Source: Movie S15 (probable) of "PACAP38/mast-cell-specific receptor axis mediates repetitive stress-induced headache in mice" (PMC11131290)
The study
The authors ask whether the neuropeptide PACAP38 and the mast cell receptor MrgprB2 have a role in stress-related headache in male mice, using restraint stress or injection of PACAP38 into the dura, in wild-type and MrgprB2-knockout animals.

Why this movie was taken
It belongs to a set imaging the intact, surgically exposed trigeminal ganglion in live anaesthetised mice. Primary sensory neurons express the calcium sensor GCaMP3 under the Pirt promoter (green, brighter when calcium rises). Probable condition: MrgprB2 knockout, imaged 3 h after dural PACAP38; if S15, a 0.4 g von Frey filament is applied to the face (V1, ophthalmic skin) after baseline imaging. Single panel, 5x objective, 200 frames; no printed clock, stimulus mark or scale bar, and the frame interval is uncertain.

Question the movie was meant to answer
Do ganglion neurons show calcium changes, spontaneously or with facial touch, and if so how many, where and when?

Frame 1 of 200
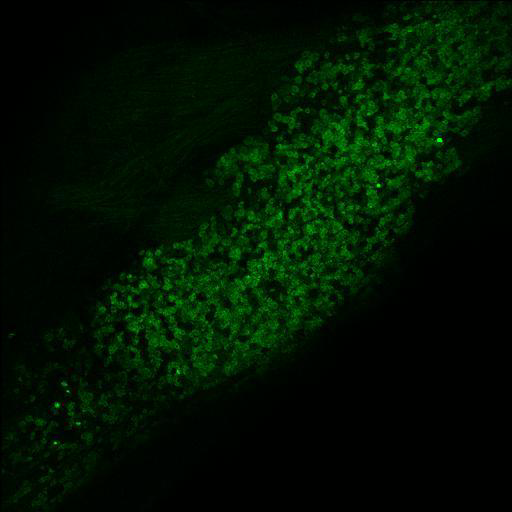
The trigeminal ganglion is at rest here, with its primary sensory neurons packed in a broad band and nearly all showing the low, even GCaMP3 signal expected at baseline calcium. Many somata appear as rings, because the sensor is largely excluded from the nucleus. The dark gaps are probably vessels, glia and unlabelled or out-of-focus cells. Faint parallel streaks beside the band are axon bundles.

Each neuron is pseudounipolar: one axon branch reaches face or dura, the other the brainstem. When spikes invade the soma, voltage-gated channels admit calcium and GCaMP3 brightens, then fades over seconds as calcium is cleared. A cell must therefore rise and fall to count as firing.

A handful of small profiles are already much brighter, most of them clustered at one end of the ganglion and two isolated toward the other. They could be spontaneously active neurons, but also damaged, calcium-loaded cells or autofluorescent debris; one frame cannot decide.

PACAP38 can activate mast cells through MrgprB2, and the mediators they release can sensitise meningeal afferents. If this is the knockout, that route is missing, so the test is whether neurons stay quiet, spontaneously or under a light facial touch. No touch response can be identified yet.

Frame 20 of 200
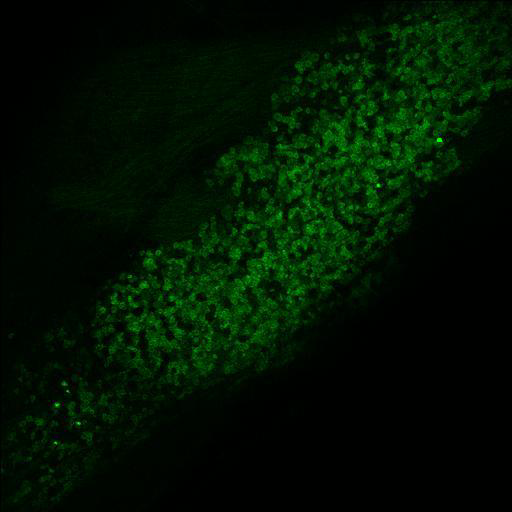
A few neurons are already firing one at a time, although most of the ganglion holds its baseline GCaMP3 signal. A soma facing the axon bundles near the sparser end brightens in frames 2 and 3. One on the opposite margin flashes at frames 4 and 6, the second time to about twice its resting signal. Another, in the corner of the band beside the sparser end, flashes weakly at frame 8 and nearly triples at frame 14. Single cells also light near the brightest isolated profile at frame 12 and in mid-band at frames 15 and 16. Each returns to its own level within a frame or two while its neighbours hold steady, as expected if a short spike burst admits calcium that is soon cleared. None is clearly lit now, and the scattered timing looks spontaneous rather than driven by one shared touch.

A small profile near the margin beside the sparser end, bright at the start, settles to a steady level by about frame 5 while nearby cells stay unchanged. It was probably clearing calcium after a burst, though its rise was not seen.

The two isolated profiles and most of the cluster at the sparser end stay bright throughout. Stable calcium overload or autofluorescence looks more likely than a single transient.

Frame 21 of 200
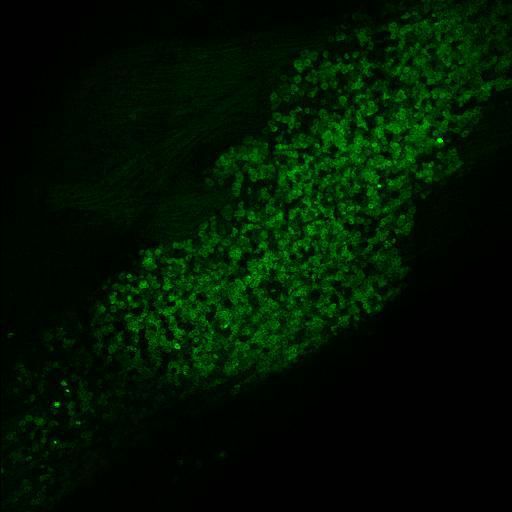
The ganglion has most likely shifted relative to the focal plane rather than fired as a population. In a single frame a strip of neurons along one margin comes into view, nearly tripling the signal there, a few faint somata appear outside the ganglion, and the sparser end loses about a third of its signal. The newly visible cells are no brighter than their resting neighbours, whereas a firing population should rise above them. Breathing, a nudge to the head or a deliberate focus step could each do this; the abruptness does not by itself mark the filament touch.

One bright ring, in the corner of the band beside the sparser end, is more likely a neuron starting a calcium rise. Its soma was already in view, its signal jumps to about twice its earlier level, and the cells around it barely change; it must still fade to count. Another soma standing out deeper in the band was flickering just as strongly before the shift, so it is not evidence of new firing.

The brightest isolated profiles persist, which still fits overload or autofluorescence. A smaller bright profile at the sparser end dims by about half together with the tissue around it, as a focus change would cause.

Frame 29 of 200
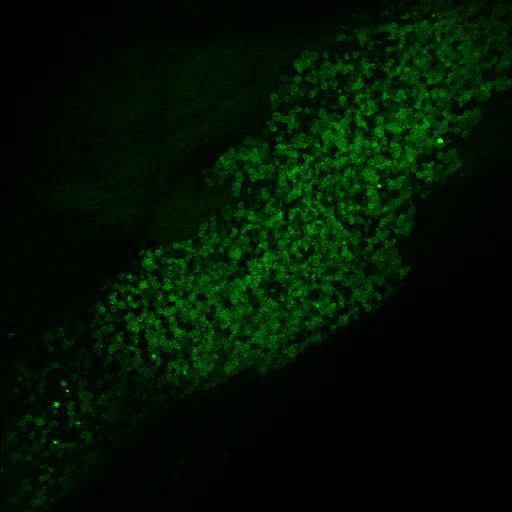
A few single neurons are probably firing sporadically while the ganglion as a whole stays at rest. The bright ring stays bright for one more frame and then falls most of the way back over the next two, a decay that fits calcium clearance. A soma on the margin nearby flashes at frame 22 and again at frame 27, and is dim now. A neuron toward the far end of the band is lit for frames 25 and 26. In the current frame the corner soma that flashed at frame 14 is bright again, so this cell is firing repeatedly.

Neurons along the margin that came into view dim slowly and together through this interval, as if the tissue were sliding back after its abrupt shift. That slow drift cannot make one soma flash and fade within a frame or two beside steady neighbours, so brief calcium entry with spikes is the better explanation for these cells.

The scattered, unsynchronised timing suggests spontaneous activity; a facial touch should recruit neurons together, probably within the ophthalmic territory. The two isolated bright profiles do not fade, so they still look overloaded or autofluorescent.

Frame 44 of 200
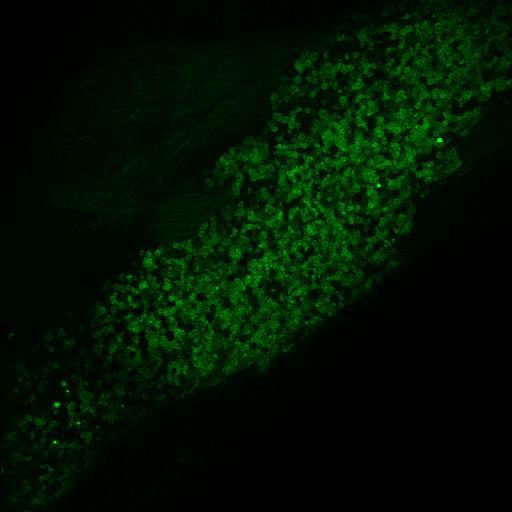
The ganglion stays near rest, with no group of neurons brightening together, so there is still no sign of a population response to touch. The corner soma lit at frame 29 is dim by the next frame, flashes again more weakly at frame 32 and is dim now. Its repeated short flashes fit a neuron firing separate bursts and clearing its calcium each time. The ring that was bright at frame 21 also flickers up weakly around frame 32, and a soma on the nearby margin does so at frames 34 and 38. These later rises are small, so they are weaker evidence of firing.

Neurons along the margin that came into view at frame 21 fade steadily through the interval, losing about a third of their signal. Many cells decline together without any having exceeded resting brightness, so the tissue is probably sliding out of the focal plane, not losing calcium after a shared response. The decline is slow and one-way, which does not suggest a breathing rhythm.

The brightest persistent profiles again fail to decay, strengthening the case for calcium overload or autofluorescence. Sparse activity alone cannot show an effect of losing MrgprB2.

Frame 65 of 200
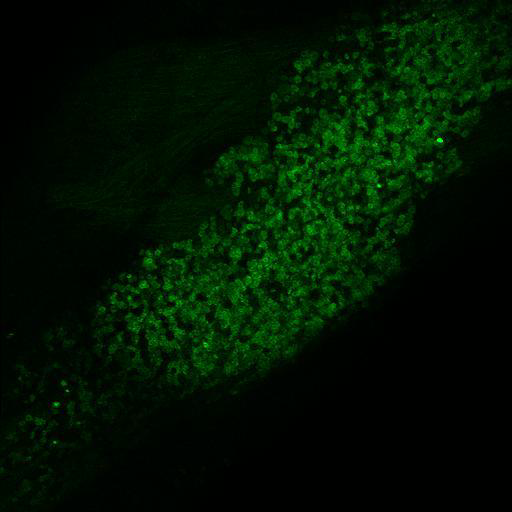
The ganglion remains near rest, but several single neurons fire in turn. A soma on the margin toward the sparser end, the one that flashed at frames 22 and 27, lights again at frames 47 and 59 and drops back within a frame each time. It does so while the margin beside it is growing fainter, so focus does not explain it. The corner soma follows at frame 63. At frame 64 a neuron near the axon-bundle margin reaches almost three times its resting signal for one frame while its neighbours stay flat, the clearest transient so far.

In the current frame another soma inside the band, near the corner cells, stands at about twice its earlier level, probably at the start of a transient; it must still fade.

The tissue has shifted again over this and the preceding frame: the marginal strip returns at resting brightness while the sparser end dims by about a fifth. That shift explains the dimmer persistent profiles at the sparser end better than calcium recovery. The neurons fire singly, in different places and frames, so no touch response is evident.

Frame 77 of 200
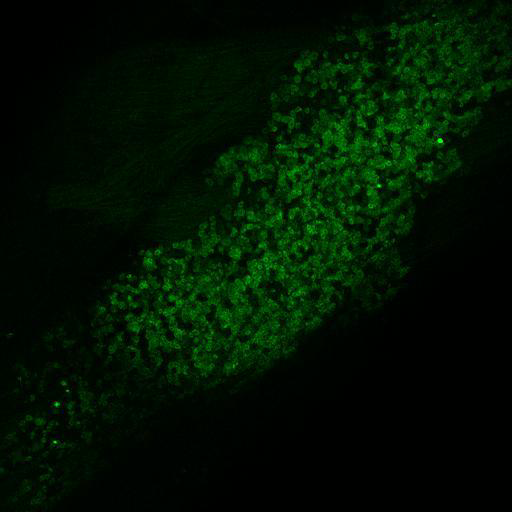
The ganglion stays at rest and this stretch is quieter than the one before. The soma that brightened inside the band at frame 65 is back to its own level in the very next frame, while its neighbours remain visible and unchanged. A very brief calcium rise is therefore likelier than a focus change, even though the tissue had just shifted.

A second soma nearby, deeper in the band, stands out around frames 71 and 75. It has varied this much in almost every stretch since the recording began, so these peaks cannot be called separate bursts. It could be a neuron firing again and again, or a cell edge moving slightly in and out of focus.

Neurons along the adjacent margin fade gradually after frame 65, and one of the persistent profiles at the sparser end sharpens again. This slow reversal of the earlier shift supports tissue movement, not calcium recovery, as the reason that profile had dimmed. The persistent profiles still look overloaded or autofluorescent. No group of neurons rises together, so a touch response remains absent so far.

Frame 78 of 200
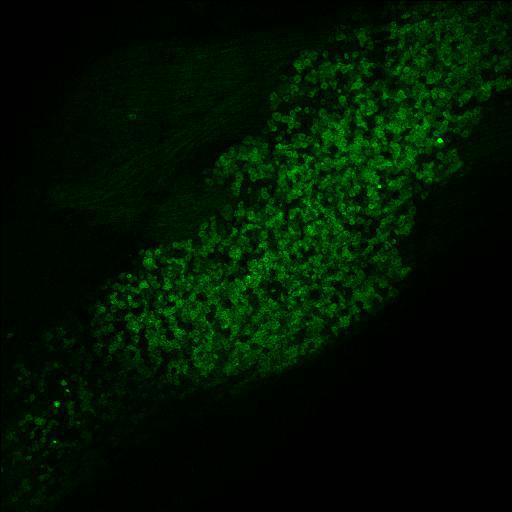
The ganglion has most likely moved through the focal plane again rather than fired. Within one frame the strip of neurons along the margin returns to view at resting brightness, its signal up by about half, a faint lone soma appears among the axon bundles outside the band, and one of the profiles at the sparser end softens. This is the same combination seen at frames 21 and 65. Calcium entering active neurons would lift individual somata above their neighbours and would not dim other cells at the same moment. The shifts come at uneven intervals, each a sudden jump followed by a slow slide back. That pattern suggests occasional body movement or refocusing rather than regular breathing, though the cause cannot be read from the images.

One small soma in the middle of the band is slightly brighter than its neighbours. The rise is close to that cell's earlier flicker and comes just as the plane shifts, so it does not count as firing. The isolated persistent profiles remain bright, and no group of neurons responds together as touch might produce.

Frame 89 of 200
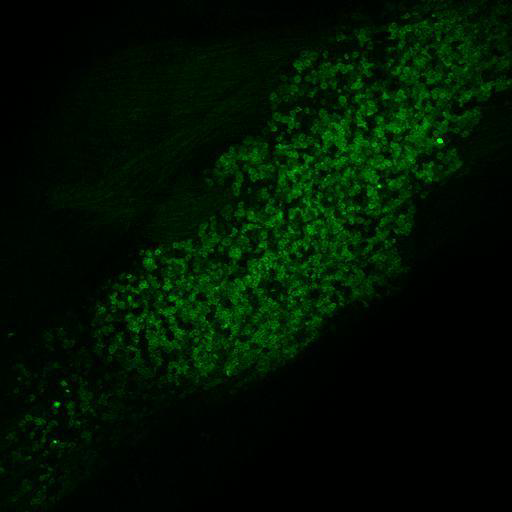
The ganglion remains near rest, and firing is confined to scattered single neurons. One near the brightest isolated profile more than doubles its signal at frame 83 and is back at rest by frame 84. The corner soma beside the sparser end, which flashed at frames 14, 29 and 63, does so again at frame 85. The marginal soma that fired at frames 47 and 59 is lit in the current frame and must still be seen to fade. The same cells recur, each at its own times, which fits neurons with their own low, irregular spontaneous discharge better than a shared touch input.

The mid-band soma that stood out at frame 78 is back at its neighbours' level, and its rise remains too small to count.

Marginal neurons dim steadily together after the shift at frame 78, losing about a quarter of their signal, as tissue sliding back through focus would cause. The two isolated persistent profiles do not decay beyond their usual fluctuation, and no group response to touch appears.

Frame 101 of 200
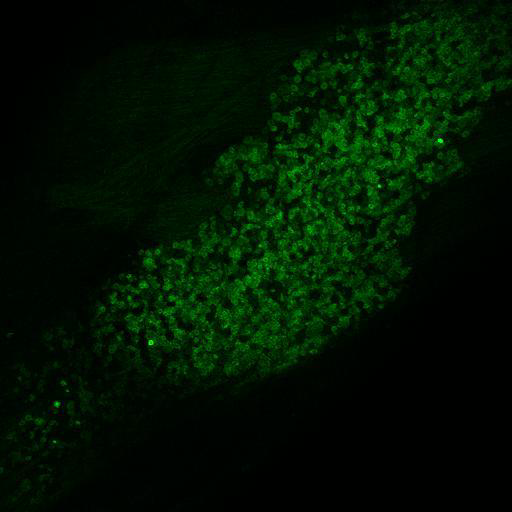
One neuron inside the band, toward the sparser end, is probably starting a strong calcium rise, while most of the ganglion stays at rest. Its soma matches its neighbours up to frame 100, then suddenly reaches about three times its resting signal, as expected if a spike burst opened voltage-gated calcium channels. The tissue also shifts at frames 100 and 101, with marginal neurons returning at resting brightness and the sparser end softening. Focus alone is a weaker explanation, because similar shifts at frames 65 and 78 revealed no comparably bright cell here, but the decay must still be seen.

The marginal soma lit at frame 89 flashes again at frame 91 and then fades. The corner soma beside the sparser end flashes weakly at frame 92, a cell right beside it at 93, and another on the margin faintly at 94. These neurons lie in one small corner of the band and fire within a few frames of each other, yet not together. They may share an irritated patch of tissue or a target field; without a stimulus mark none of them can be assigned to the filament.

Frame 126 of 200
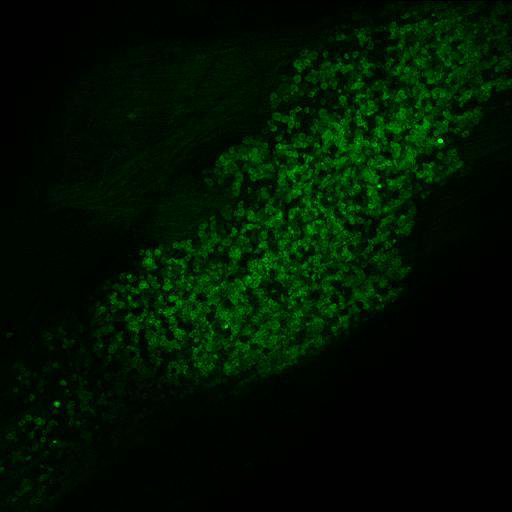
The neuron that lit up strongly at frame 101 has very probably fired two short bursts and cleared its calcium. It falls to rest at frame 102, brightens again at 103 to a lesser degree, and then stays at its neighbours' level while the cells around it keep their resting GCaMP3 signal. A single focus change would not turn one cell on and off twice, so firing is the better explanation.

The marginal soma that fired at frames 89 and 91 flashes at 107, 113 and 119, at best to about two and a half times its resting level and gone within a frame each time. The six-frame spacing suggests repetitive discharge, although three flashes are few and rhythmic tissue movement is not fully excluded. Across the recording this is one of the most active neurons in view.

The tissue shifts again at frames 123 and 124. In the current frame a soma deeper in the band stands out modestly, but it has flickered as strongly since the start, so it is not a new transient. The activity stays confined to a few cells firing at different moments, which fits spontaneous discharge better than a shared touch input. No group response has appeared.

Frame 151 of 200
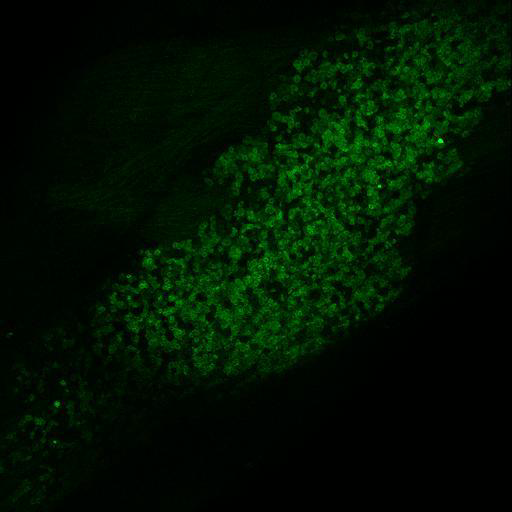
The ganglion stays mostly at rest, with single neurons still firing now and then. The soma deep in the band that stood out at frame 126 drops back, but it continues to flicker as before, so no calcium transient can be claimed for it. The corner soma beside the sparser end flashes at frame 130 and faintly at 150.

At frame 137 two touching somata on the margin near the sparser half brighten together, each to about twice its resting level, and are dim in the next frame. Both had fired separately earlier. They could share an input, be coupled through the satellite glia around them, or have coincided by chance. The tissue shifts slightly in the same frame, but the cells around them hardly change, so focus alone explains them less well.

The brightest isolated profile still does not decay. The profiles at the sparser end are fainter than at the start, along with all the tissue there, which suggests that this end is leaving the focal plane.

If a filament was applied during this stretch, it recruited no more than these two neurons together. Without the stimulus time or a wild-type comparison, the quiet cannot be credited to loss of MrgprB2.

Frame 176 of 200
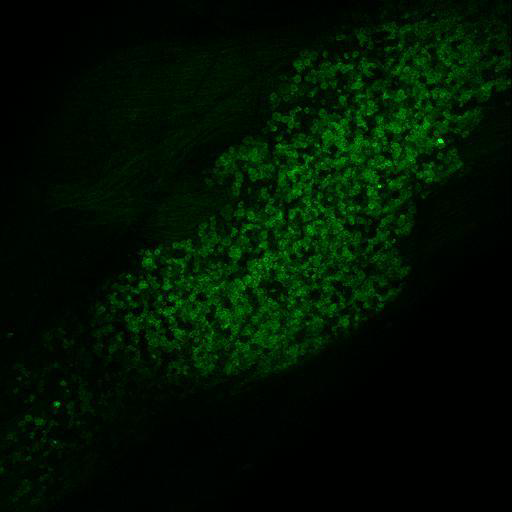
Several neurons fire in this stretch, most of them within a few frames of each other, while the ganglion as a whole stays at rest. A soma well inside the upper band, away from the sparser end, more than doubles its signal at frame 159. At frame 160 two neurons in the corner beside the sparser end light together: the cell that fired at frames 101 and 103, and the one that fired at 65, now at more than twice its resting signal. The first is lit again at 162 and 163, with small neighbours flashing beside it. A cell on the broad margin follows at 165 and one in mid-band at 166. Each is back at rest within a frame or two, as expected for short spike bursts and rapid calcium clearance. After frame 166 none clearly rises.

The tissue shifts again at frame 159, when the sparser end loses a quarter of its signal and one small persistent profile there halves with it. Most of these cells light after that step and then fade in a steadier plane, so focus does not explain them.

The run could be chance clustering of spontaneous firing, arousal or movement, or a weak touch. Its cells are few and spread along the band, and no stimulus is marked, so it cannot be called a response.

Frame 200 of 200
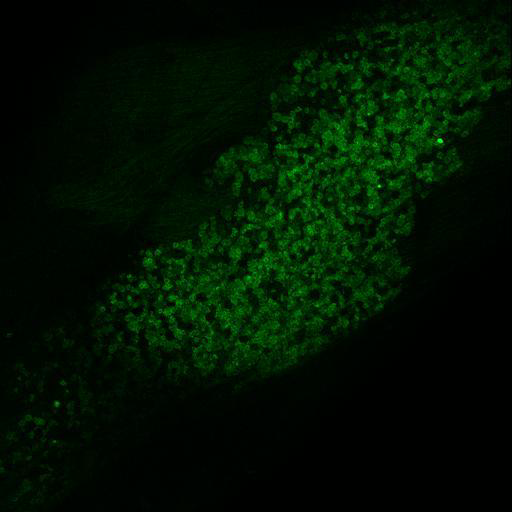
The ganglion ends the recording near rest, with only slight single-cell activity. A soma on the margin near the sparser half, one of the pair that lit together at frame 137, flashes once at frame 186 to about twice its resting level. The corner soma beside the sparser end shows a weak rise at 189, and a small marginal cell flashes at 187, but its signal flickers often. No group brightens together, and somata through the middle of the band keep their low GCaMP3 signal.

The brightest isolated profile ends within about a tenth of its starting signal, and its smaller companion within about a fifth. Neither ever shows a transient, so both are better explained by calcium overload or autofluorescence than by firing. The main profile at the sparser end dims at frame 181, in the same frame that the tissue shifts and the cells around it dim, so focus is the likelier cause.

Overall, a small set of neurons fired singly at scattered times, both early and late, and several fired repeatedly from one corner of the band. No joint population response to touch was seen. That fits weak sensitisation, as loss of MrgprB2 might produce, but equally a movie without a stimulus; only matched wild-type recordings could separate these.

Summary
Trigeminal sensory neurons carry signals from face and dura to the brainstem. When spikes reach a soma, voltage-gated channels admit calcium and GCaMP3 brightens; pumps and organelles then clear it, so an active cell should rise and fall. Over 200 frames nearly all neurons kept their low baseline signal. About eighteen somata brightened clearly, usually for one or two frames and to roughly one and a half to three times their resting level, while their neighbours stayed flat. Some fired once, as at frames 12, 64, 83, 159 and 166; others repeated, including a corner soma (14, 29, 63, 85) and a marginal soma (22, 27, 47, 59, 107, 113, 119, 137). The strongest fired at 101 and 103 and again at 160 to 163. These were probably short spike bursts. The marginal strip jumped into view at frames 21, 65, 78 and 100, with smaller steps at 123, 137, 159 and 181, and slid back slowly, while the sparser end mostly dimmed; this is tissue movement, not firing. Two isolated bright profiles stayed lit throughout without a transient, fitting calcium overload or autofluorescence. Those at the sparser end faded with the tissue around them.

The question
The movie answers this partly. Spontaneous-type activity is probable and sparse: about eighteen neurons, spread through the recording from the first frames to frame 186, and nearly half of them in one small corner of the band beside the sparser end. The count is approximate because most transients last a single frame, weak ones are lost in flicker, and tissue movement can mimic or hide brightening. Facial touch is not answered. At most two clearly active neurons lit in the same frame (137 and 160), and no stimulus is marked. Two filament recordings from the same set that were compared are only 15 frames long and carry a printed filament label at frames 5 and 6, so this unmarked 200-frame movie is more likely a no-stimulus recording such as Movie S6. The same recording also appears under another file number, so file order is a poor guide to its identity. No recording known to be a matched wild-type was available, so the quiet cannot be credited to loss of MrgprB2.

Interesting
1. The persistent bright profiles look compact and filled, whereas resting neurons often show a dark nucleus. Injured neurons can lose nuclear exclusion of the sensor; autofluorescent immune cells are another possibility. I am confident that the two isolated ones persist, not of their identity. Imaging at a second wavelength, then staining for injury, macrophage and mast cell markers, would separate these.

2. Eight of the eighteen active somata, including the most repetitive ones, lay in about a twentieth of the band's area, beside the sparser end. They might share a target such as dura, or an irritated patch of nerve or ganglion; the patch was picked after seeing the events, so confidence is moderate. In inflamed mice, blocking the nerve with lidocaine silenced most spontaneous transients in dorsal root ganglion (PMC11017743), which points to a peripheral origin there. The same block here, with retrograde tracer from dura and V1 skin, would test origin and target.

3. Neurons lit in the same frame twice: a touching pair at 137 and two corner cells at 160. In neonatal trigeminal ganglion ex vivo, correlated pairs tended to lie close together, although spontaneous activity there was diminished by adulthood (PMC9522796). Shared input, coupling through satellite glia or chance could each explain two coincidences, so confidence is low. Faster motion-corrected imaging with a gap junction blocker would test coupling.

